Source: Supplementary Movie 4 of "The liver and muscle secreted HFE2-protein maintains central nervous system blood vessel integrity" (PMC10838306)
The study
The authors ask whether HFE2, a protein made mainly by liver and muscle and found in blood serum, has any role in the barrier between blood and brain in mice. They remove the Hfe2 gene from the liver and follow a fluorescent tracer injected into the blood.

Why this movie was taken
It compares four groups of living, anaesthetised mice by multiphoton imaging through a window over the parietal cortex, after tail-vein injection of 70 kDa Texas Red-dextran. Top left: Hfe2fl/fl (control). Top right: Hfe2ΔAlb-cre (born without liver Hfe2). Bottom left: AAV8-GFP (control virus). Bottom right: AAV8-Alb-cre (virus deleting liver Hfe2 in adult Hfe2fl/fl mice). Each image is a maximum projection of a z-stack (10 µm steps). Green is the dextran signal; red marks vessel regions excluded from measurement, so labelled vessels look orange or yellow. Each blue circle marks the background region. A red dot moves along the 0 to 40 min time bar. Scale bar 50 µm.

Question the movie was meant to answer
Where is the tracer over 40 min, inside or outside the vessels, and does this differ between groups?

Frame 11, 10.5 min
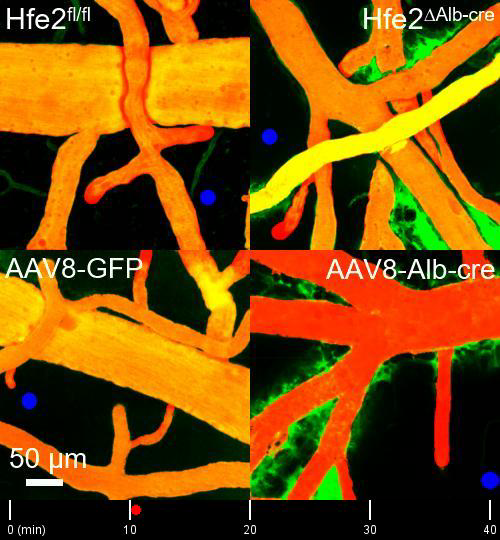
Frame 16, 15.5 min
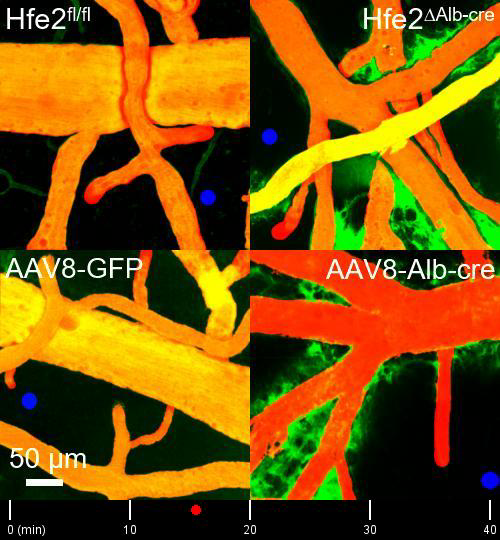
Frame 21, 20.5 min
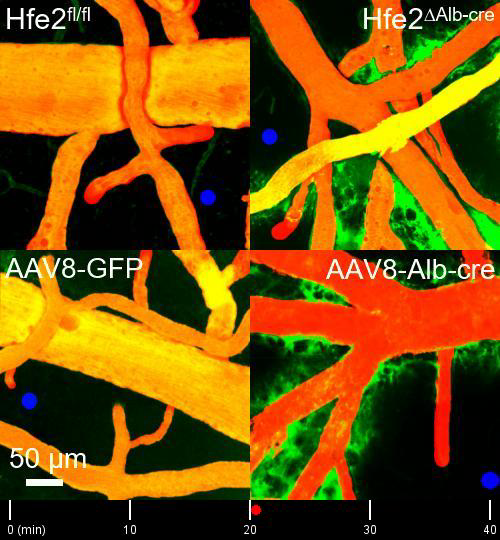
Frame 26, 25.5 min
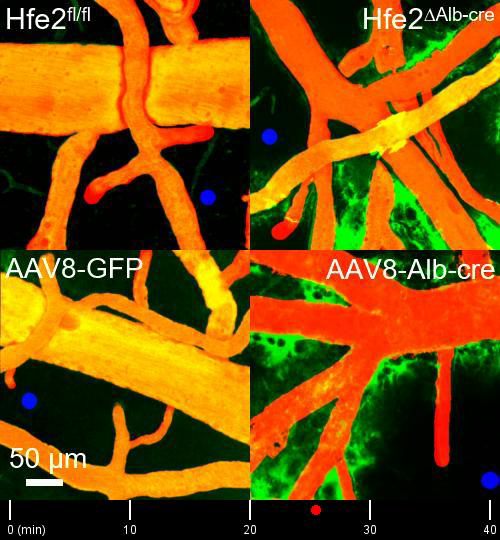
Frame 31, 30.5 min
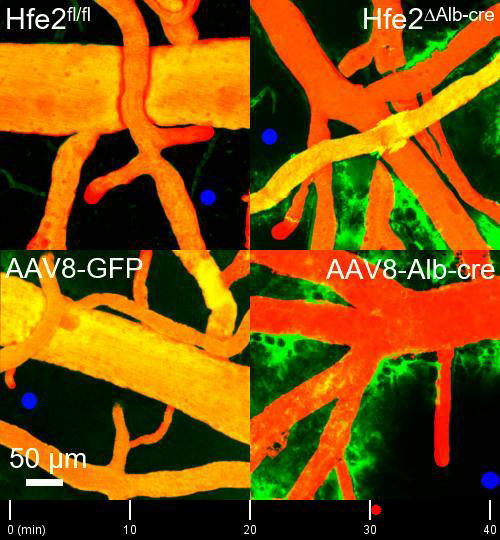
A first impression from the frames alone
Escaped dextran looks brighter outside the vessels than in the lumens beside it. Frames: the wedges and pools reach near-maximal dextran signal while adjoining lumens show only moderate signal (Hfe2ΔAlb-cre) or very weak signal (AAV8-Alb-cre after about 7 min). The brightest vessel shows that masked lumens can also display high dextran signal, so the overlay alone does not explain the difference. Established knowledge: brain extracellular space is roughly a fifth of tissue volume, so passive leakage into parenchyma should look dimmer than plasma. Inference: the tracer may lie in an open superficial fluid space, be bound or taken up by cells, remain from an earlier higher plasma level, or look brighter because it is shallower and free of absorbing red cells.

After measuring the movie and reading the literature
Leaked tracer outshines the blood beside it
In all four leaky mouse recordings opened, some of the dye that escaped from brain-surface vessels looked brighter than the dyed blood next to it; the paper already uses this as its leakage score, and the likely but untested reason is that leaked plasma lacks the red cells that dim blood.

The observation is real; its cause is untested. In 4 of 4 leaky panels, and 0 of 4 non-leaky panels, escaped dextran becomes brighter than the blood beside it. Each panel is one field in one mouse. In Hfe2ΔAlb-cre, pools reach the display ceiling (about 250) while the neighbouring vein is 159 at frame 8. In AAV8-Alb-cre a wedge reaches 250 at frame 13 while the main vein has fallen from 139 to 51. The red overlay is not responsible, because a masked vessel itself reads 250-254.

The most likely explanation is ordinary, at about 60%. Red cells exclude dextran, so whole blood shows a little over half the signal of its own plasma (established knowledge). Plasma that leaves without red cells and collects in open space near the surface should look up to about 1.8 times brighter without being concentrated. The early excess, about 1.5-1.8 and present before much lumen dimming in all four leaky panels, fits. The expectation that a leak must look fivefold dimmer applies to tissue extracellular space, not to a fluid pocket. Supplementary Fig. 1g shows dextran densest at the surface.

Several results go against a simple account. In the first frame the excess is clear in only one of four leaky panels. Time since injection is unknown. The later ratios, near 5 in AAV8-Alb-cre and 2.3-2.6 in the RGMa panels, are too large for red-cell exclusion alone and need dimmer lumens. In AAV8-Alb-cre that dimming is stepwise and uneven, with one vein brightening as another fades, and the AAV8-GFP control also jumps. Automatic gain and maximum projection leave optical effects open at about 22%. Six of seven measured pools fell by frame 40, which argues against binding, but one stayed at 240 and the RGMa panels did not clearly clear. Haematocrit, plasma dextran and matched depth could not be tested.

The source paper already uses the phenomenon. Its absolute leakage score is the fraction of tissue pixels above the vessel mode, plotted per mouse in Figs 1c and 4b and Supplementary Fig. 1h, where some knockouts overlap controls. I found no explanation in the passages read. What remains is a caution, by inference: because the threshold is the lumen, a dimming lumen can raise the score without further leakage. In the AAV8-Alb-cre panel (1 of 4 leaky panels) the mode falls from 153 to about 50 while the fraction rises to 51%; how much of that rise is real leakage was not separated.

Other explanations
1. Overlay compression: <2%, excluded by masked vessel at 250-254 and mask-free Fig. 1c.
2. Depth, focus, maximum projection or gain as main cause: about 22%. For: uneven stepwise lumens, control jumps, automatic gain and maximum projection. Against: present in 4 of 4 leaky and 0 of 4 non-leaky panels; one common gain cannot change a within-frame ratio. The needed test (raw depth-matched stacks) is not available.
3. Tracer kept from an earlier higher plasma level, as sole cause: about 8%; as contributor to later growth, about 70%. For: lumens fall while pools stay high. Against: excess precedes most dimming in 4 of 4 panels, and a new pool reaches 248 after lumen decline. Time from injection to frame 1 is unknown, so an earlier peak is not excluded.
4. Binding, uptake or true concentration: about 10%. Against: 6 of 7 measured pools fell by frame 40 (253 to 158, 250 to 149, 252 to 33, 251 to 49, 237 to 160, p90 219 to 97). For: 1 of 7 stayed (corner of AAV8-Alb-cre, 247 to 240), the bright fraction did not clearly fall in the RGMa panels (0.079 and 0.30 at frame 40), and falls may partly be focus. Fixable tracer says nothing about binding in life.
5. Dye above the brain: not excluded for individual pools; authors say they removed dye above the top vessels.

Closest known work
PMC10838306 (source, opened): same phenomenon, used as the leakage score; cause not discussed in passages read. This is the nearest known; what is left as new is only an untested explanation and a caution about the score.
PMC3197572 (passages opened): same tracer; extravasated plasma fluorescent, red cells dark, red cells kept out of tissue pores. Differs: laser-ruptured arteriole; no outside/lumen ratio in passages read.
PMC13661524 (passages opened): surface vessels leak fluorescein into the sub-pial region; differs: 70 kDa dextran retained, no bright pools described in passages read.
PMC11291892 (abstract only): perivascular spaces of pial arteries and, less often, veins fill with 70 kDa dextran from cerebrospinal fluid; a candidate space, not leakage.

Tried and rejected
Overlay compression (rejected). A single common gain step for AAV8-Alb-cre lumen dimming: at frames 5-6 lumens x0.72 v existing leaks x0.97, at 7-8 x0.79 v x0.87; not one common gain, but continued filling confuses the test. Retention as sole cause (weakened, not excluded). Binding as main cause (6 of 7 pools fell, 1 did not). First AAV wedge box lay on vessel and was corrected; 'top pool' and 'patch in mask' boxes lay largely on lumen and were not used. Searches of titles and abstracts found no published pool-over-lumen ratio, a limited search.

